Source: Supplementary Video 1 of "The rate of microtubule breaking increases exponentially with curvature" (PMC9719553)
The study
The authors film microtubules made from purified tubulin as they are propelled over glass by kinesin-1 motors, with no cells present. They measure the shapes and local curvature of the filaments and look for rare breaking events.

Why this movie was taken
It is the first of four repeat experiments under the same conditions (1 mM ATP, about 500 kinesins per µm²). The glass is coated with casein and full-length Drosophila kinesin-1. Microtubules are labelled with rhodamine and stabilised with paclitaxel; they appear orange on a dark background. The motors are not labelled. It is a single panel of epi-fluorescence images (100x oil objective) from one randomly chosen field, 133.12 µm x 133.12 µm, at about 24 °C. The original recording was one image every 2 s (0.2 s exposure) for 30 min; the video is said to play at 50x real speed. The file has only 181 frames, so images were probably skipped (about 10 s per frame if it covers the full run, not stated). No clock or scale bar is visible in the first and last frames.

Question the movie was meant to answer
How do the microtubules move and bend on the motor-coated surface, and do any of them break, and if so in what circumstances?

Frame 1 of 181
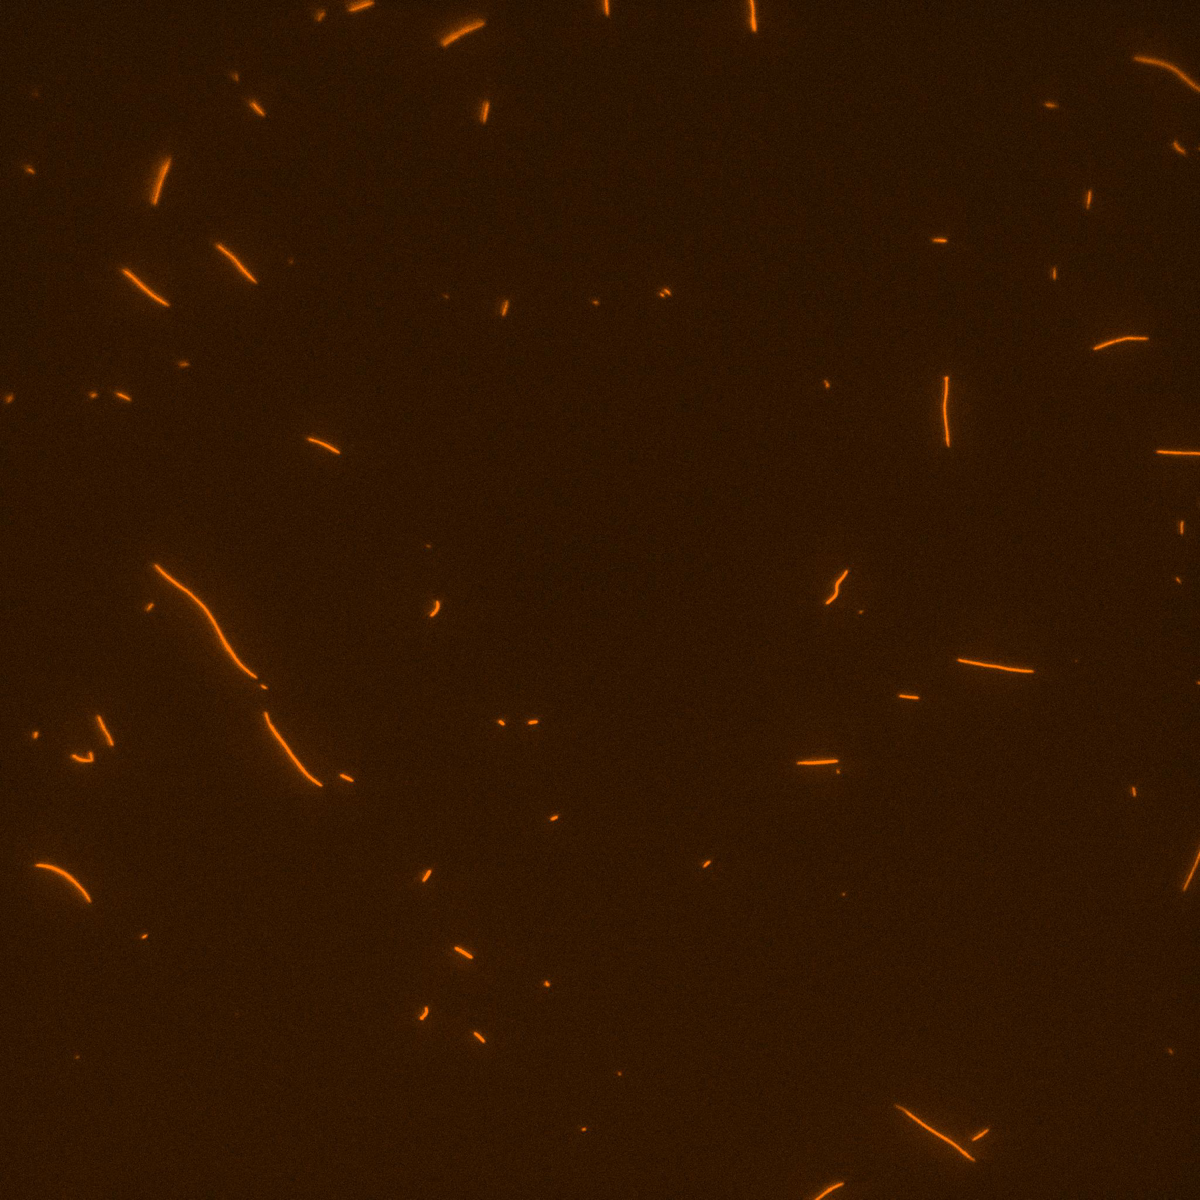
This is a gliding assay, a motor system stripped to two proteins. Kinesin-1 is held on casein-coated glass with its heads free. Each motor hydrolyses ATP and steps toward a microtubule's plus end, and because the motor is anchored, the filament slides minus end first. At about 500 motors per µm², a filament several micrometres long is probably held by dozens of kinesins at once. Its free leading tip fluctuates until it binds the next motor, and that tip sets the path the rest follows. Paclitaxel suppresses depolymerisation, so a filament that shortens or splits would point to mechanical damage more than to normal dynamics. The experiment asks whether motor forces ever bend the lattice far enough to break it.

The population starts sparse and mixed: many fragments of 1–2 µm, a number of filaments of 5–10 µm, and one of about 17 µm. Most are straight or gently curved, as expected for stiff polymers whose thermal persistence length is in the millimetre range in other work. A few are bent more sharply, including a short S-shaped filament and a small hook that could also be two overlapping pieces. Such bends suggest motor or attachment forces, but one frame shows neither motion nor breakage; the short pieces may date from preparation.

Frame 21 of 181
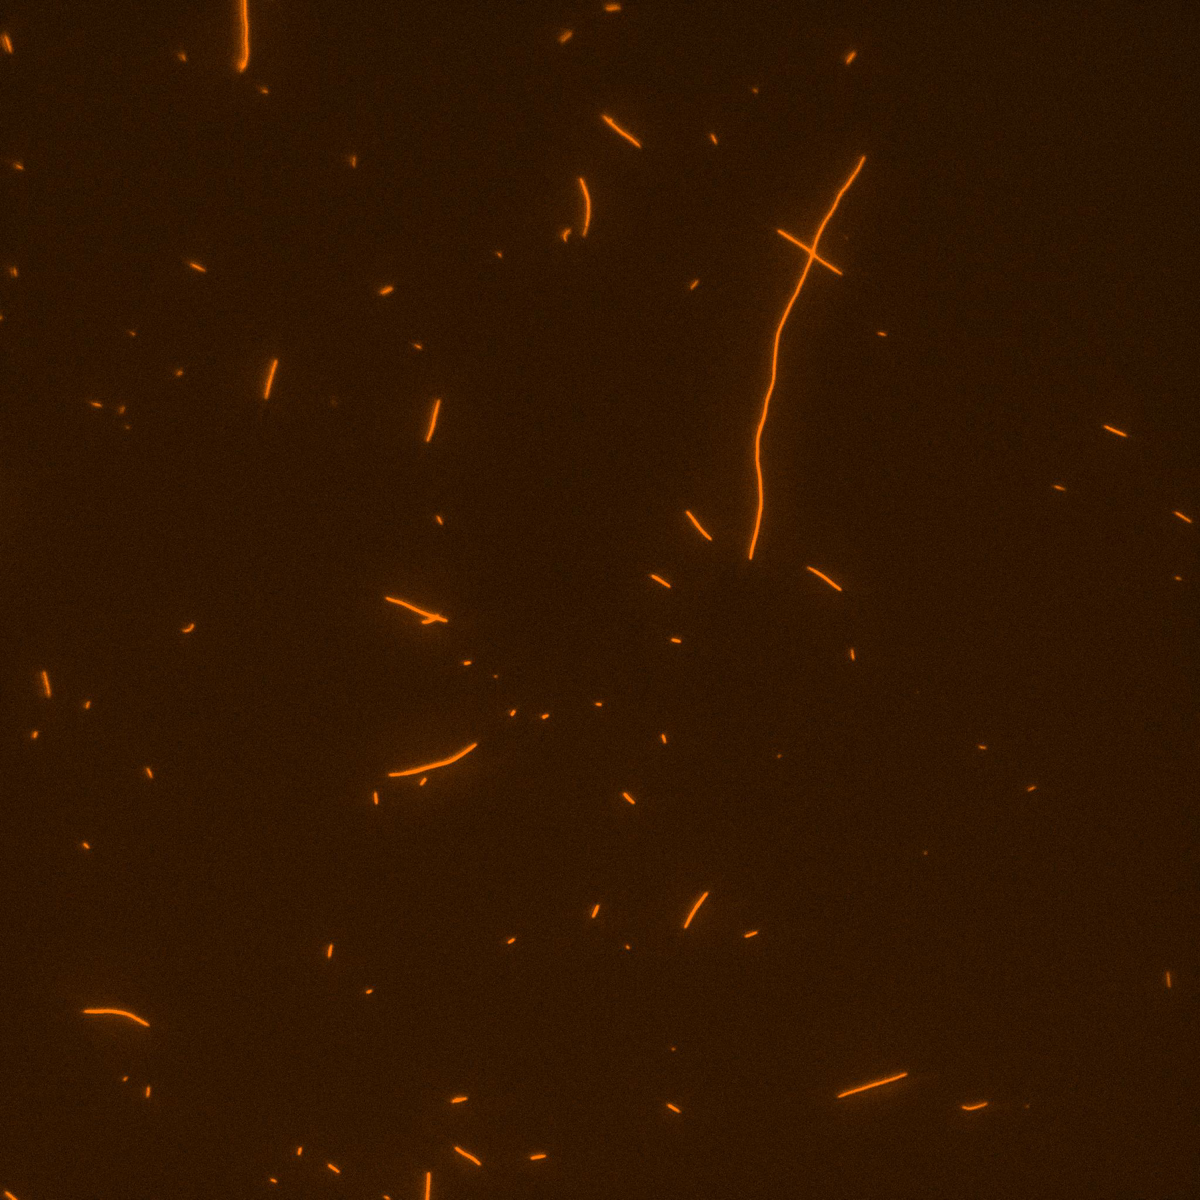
The anchored kinesins are now clearly transporting filaments: almost every microtubule has changed place, while a tiny fragment that has not moved rules out stage drift and is probably bound without productive motors. A microtubule about 48 µm long has glided in from outside the field. Its front end advanced about 28 µm over its last three frames, or roughly 0.9 µm/s if frames are 10 s apart, near the usual speed of kinesin-1 at saturating ATP. Its rear now lies on the track its body occupied earlier, which supports tip-led steering; its shallow waves probably record the tip's wandering, held in place by motors along the shaft.

A filament of about 5.5 µm shows what happens when a tip stalls. At frame 11 its front was curled into a tight hook and its shaft had buckled, and it was still bent at frame 12. At frame 13 a straight filament of the same length lay nearby, so it probably escaped whole.

The 48 µm filament now crosses another of about 8 µm. Such a crossing could obstruct motors or load the lattice, but both filaments look continuous and nearly straight there. I see no clear break; filaments entering and leaving make length changes across the population uninformative.

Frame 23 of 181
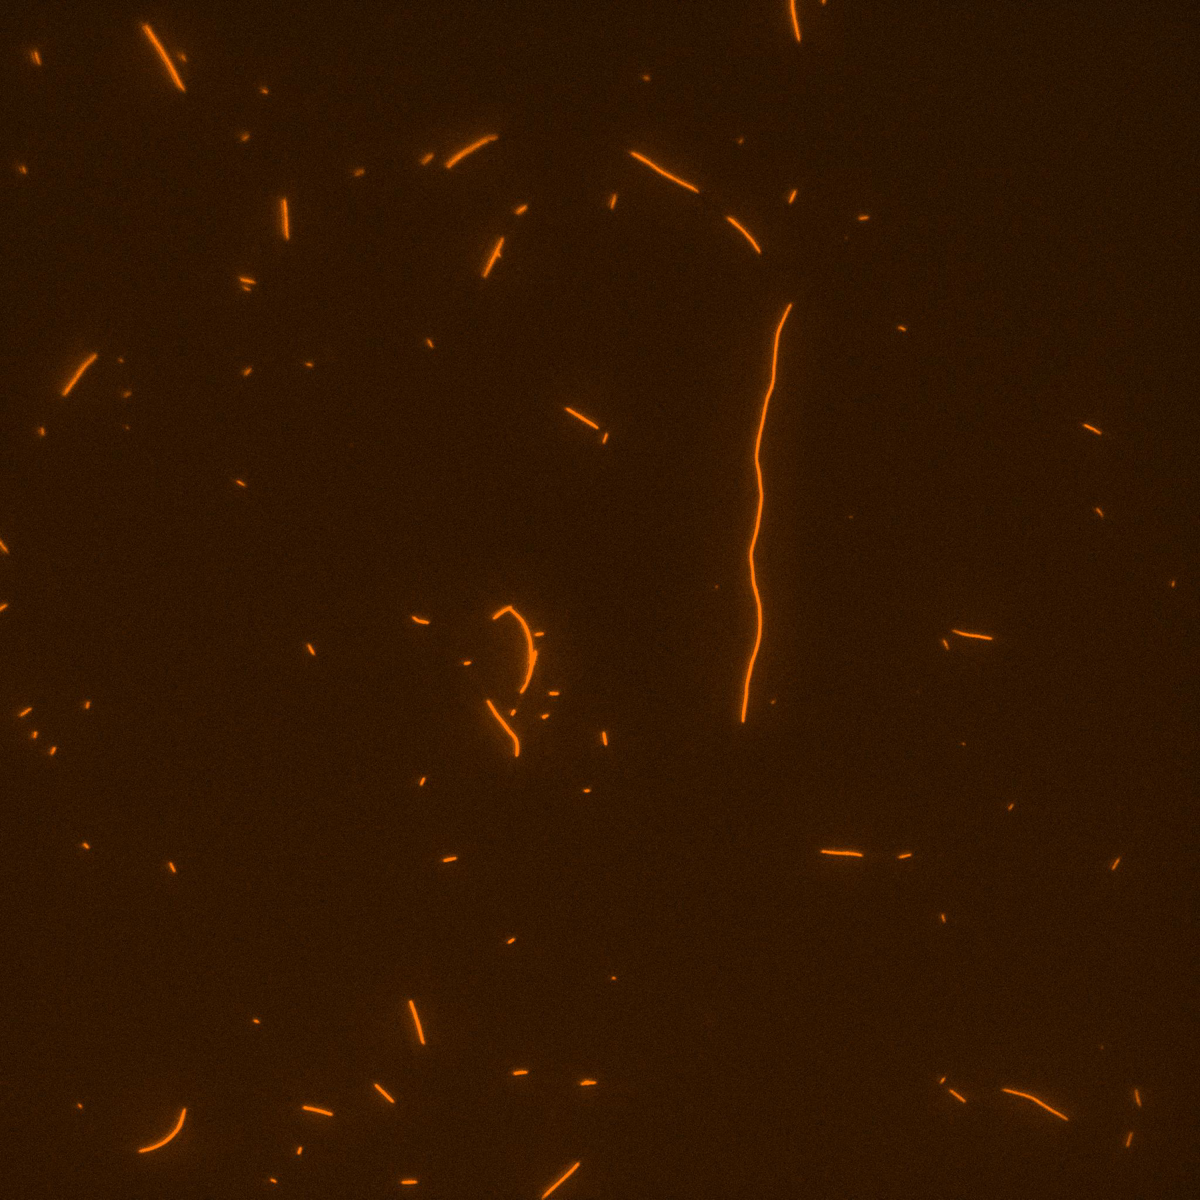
The kinesins are feeding each microtubule along the path laid down by its own leading tip. The roughly 48 µm filament advances about 9 µm per frame at both ends, so it is neither stretching nor piling up. Its older waves stay fixed on the glass while the body slides through them, and new ones appear only at the front. That strengthens tip-led steering.

The crossing did no visible harm: the 8 µm filament glided away at unchanged length.

The harshest bend is in the filament that entered near the stationary fragments. Its tip turned back through roughly 150°, its body folded into a J with a bend only a few micrometres across, and it then straightened at the same length of about 8 µm. A wandering or briefly deflected tip probably started the turn, and motors behind drove the shaft through it.

Another 10 µm filament now curves, but its hooked front adds about 2 µm, so the hook is probably an overlapping short piece. I see no break.

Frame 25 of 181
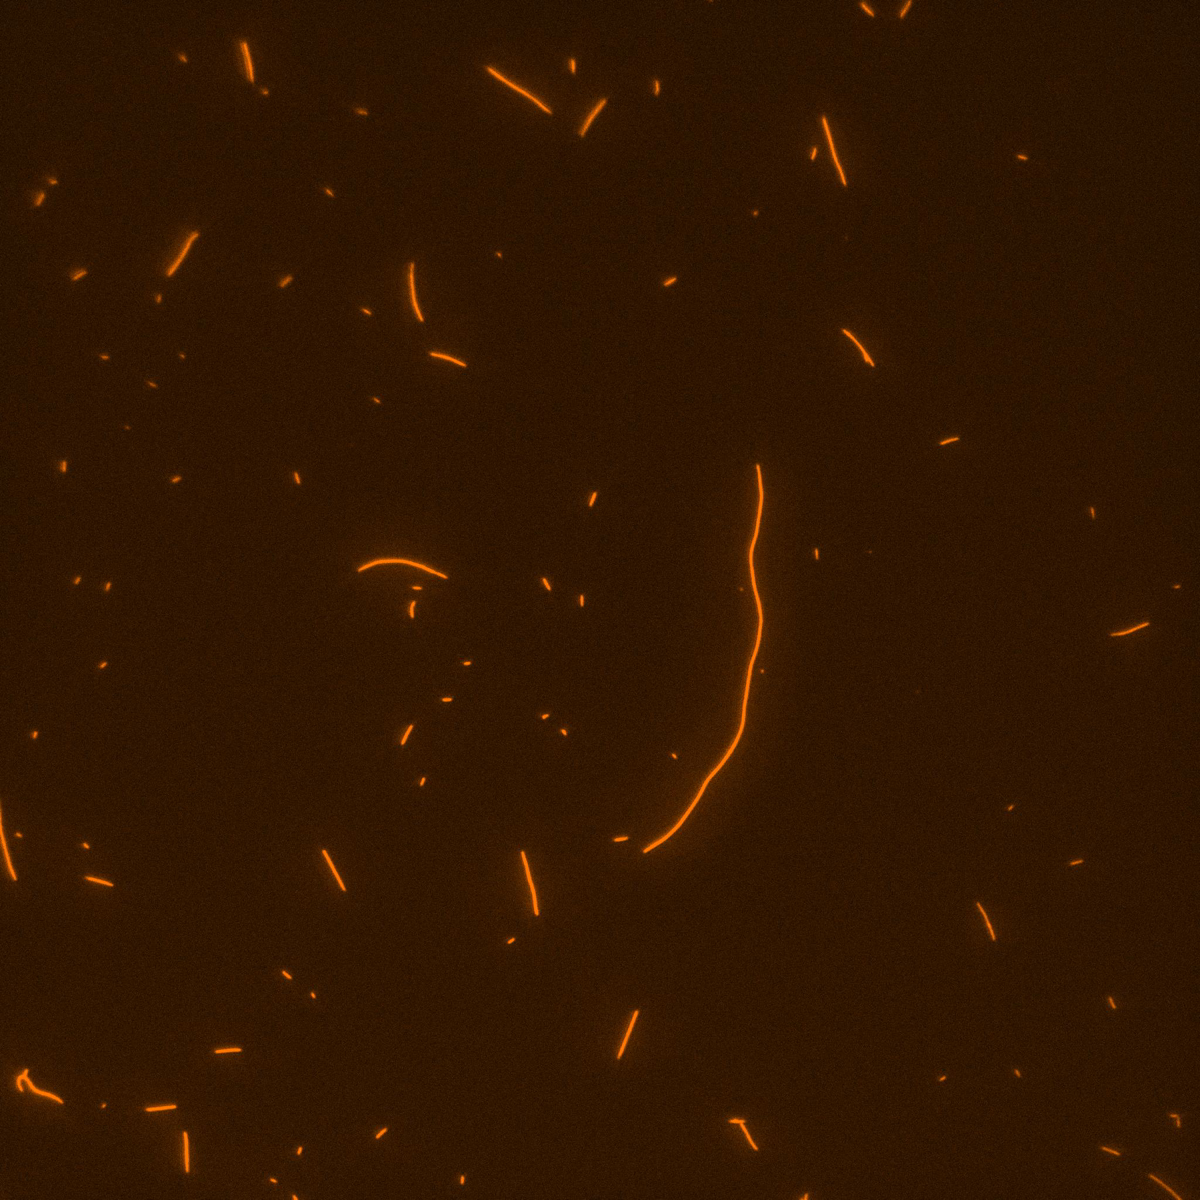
The anchored kinesins are carrying the longest microtubule around a broad turn of about 45° without visible damage. Its tip and tail each advanced about 18 µm over two frames, so its length is conserved and speed is unchanged. The older waves stay where they were on the glass, while the new turn was laid down by the tip and is now being filled by the body behind it.

The 10 µm microtubule left its apparent hook behind, heading in a different direction at its original length. This supports an overlapping fragment rather than a bent tip or a break. The formerly J-folded filament also keeps its length and is nearly straight, so its bending was recoverable.

A filament of about 7 µm near the lower left edge now ends in a tight hook, only 1–2 µm across. Its leading tip may have snagged while motors behind kept pushing, but another overlap is possible. Several tiny fragments remain pinned. I see no clear break.

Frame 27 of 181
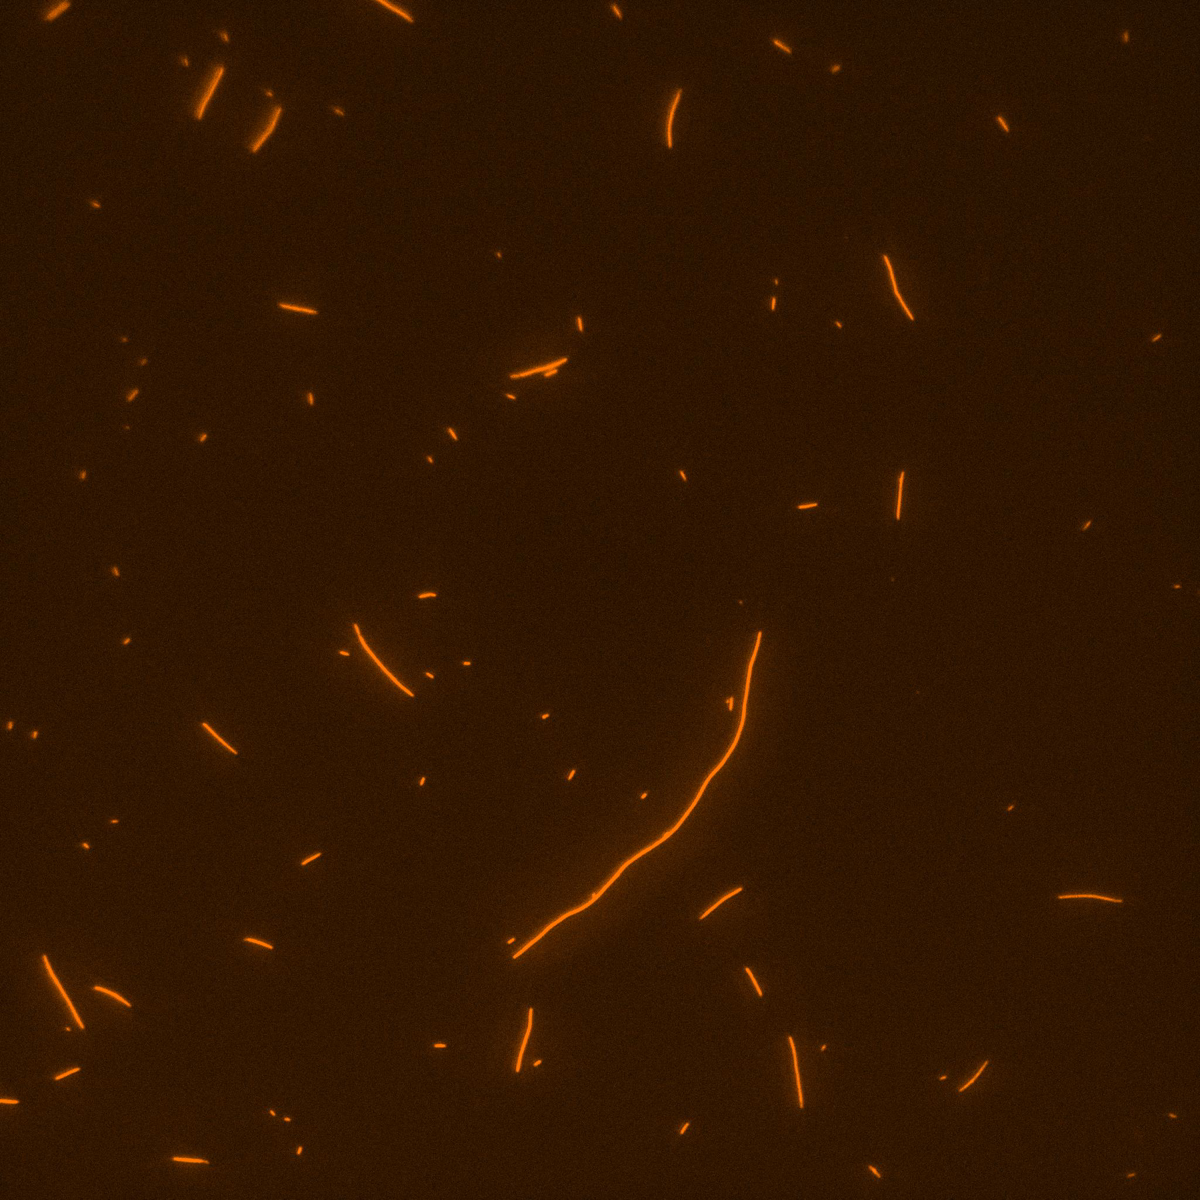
The kinesins have driven the 10 µm microtubule through another severe but reversible bend. Its leading tip swung through about 100°, and motors behind fed the shaft around a corner only 1–2 µm in radius. One frame later it is a gentle arc on its new heading, still about 10 µm long. The tip was probably deflected before it caught motors pointing it along a new course. Recovery of shape without lost length suggests that the lattice flexed elastically, although damage below optical resolution could go unseen.

The 48 µm microtubule again moved about 18 µm at both ends, and its body now fills the broad turn. Small bumps along it are probably short filaments overlapping it, since the shaft is continuous there. Similarly, a small piece beside a 6 µm filament is probably a neighbour, as that filament has not shortened.

The hooked filament at the lower left edge is gone, probably out of the field, so its fate is unresolved. I see no clear break.

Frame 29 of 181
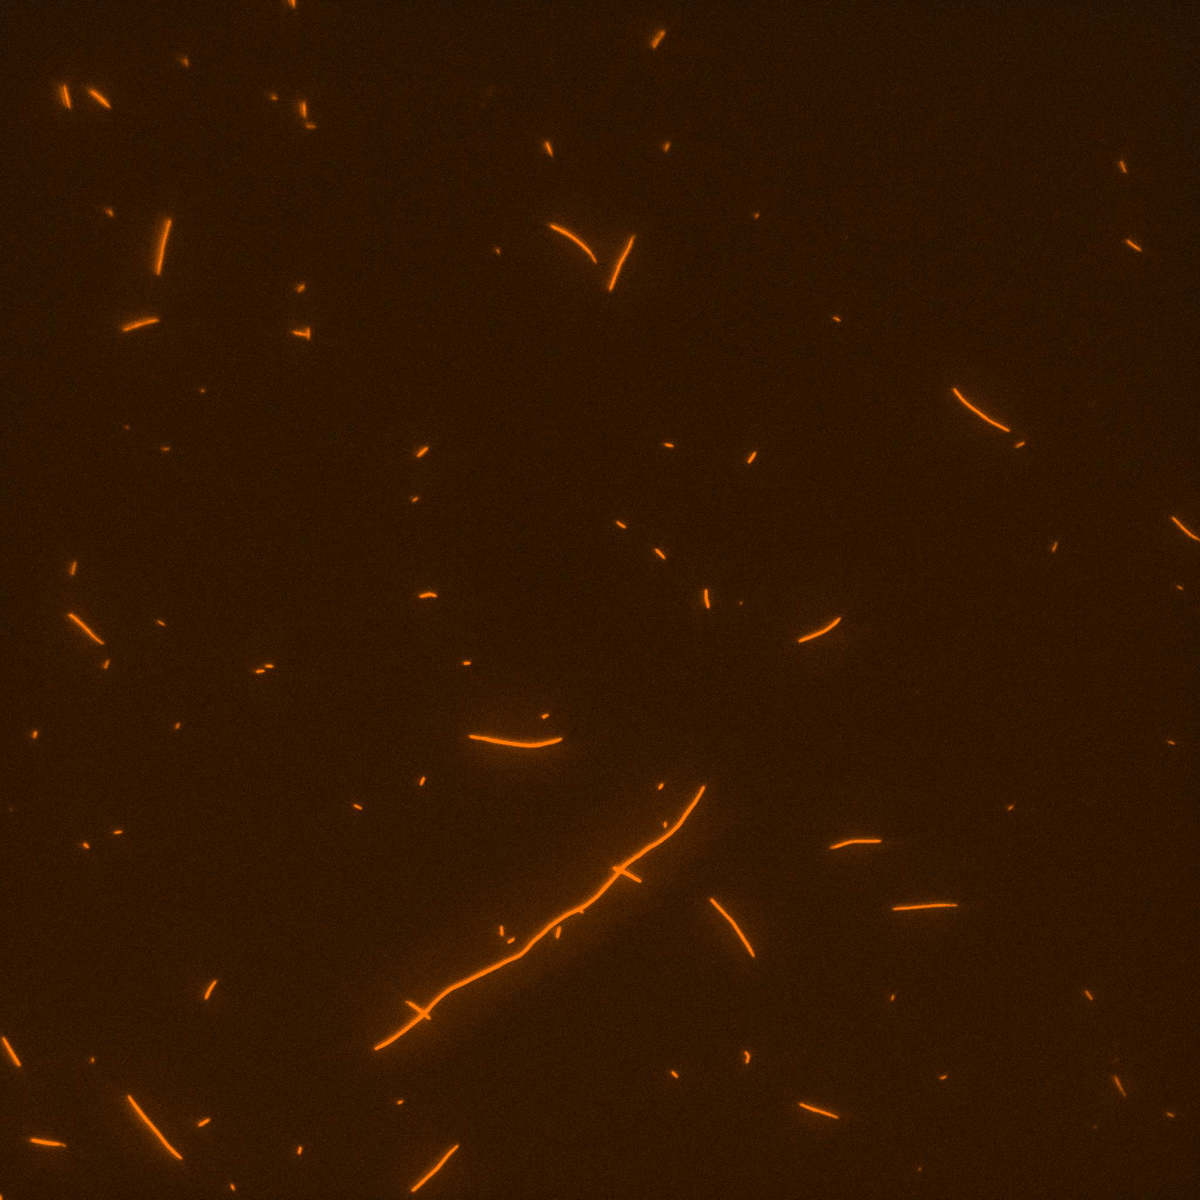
The kinesins are driving two short microtubules across the longest one, giving the first well-timed test of whether crossings load the lattice. The two, about 3 µm each, approach from opposite sides. Each still covers roughly 9 µm in the frame that brings it onto the long shaft, so neither stalls. The long filament again advances about 18 µm over two frames at both ends, with no gap, offset or sharp corner at either crossing. Each crosser probably lifts over the shaft, kept moving by motors on either side; full-length kinesin's long tether would help.

The 6 µm microtubule keeps its length while its tip swings through roughly 130° over two frames. It now lies beside an oncoming filament in a V that resembles a fracture, but each can be traced back separately.

The 10 µm microtubule bends onto another new heading, also without shortening. Turning is therefore common and breakage is not: I see no break.

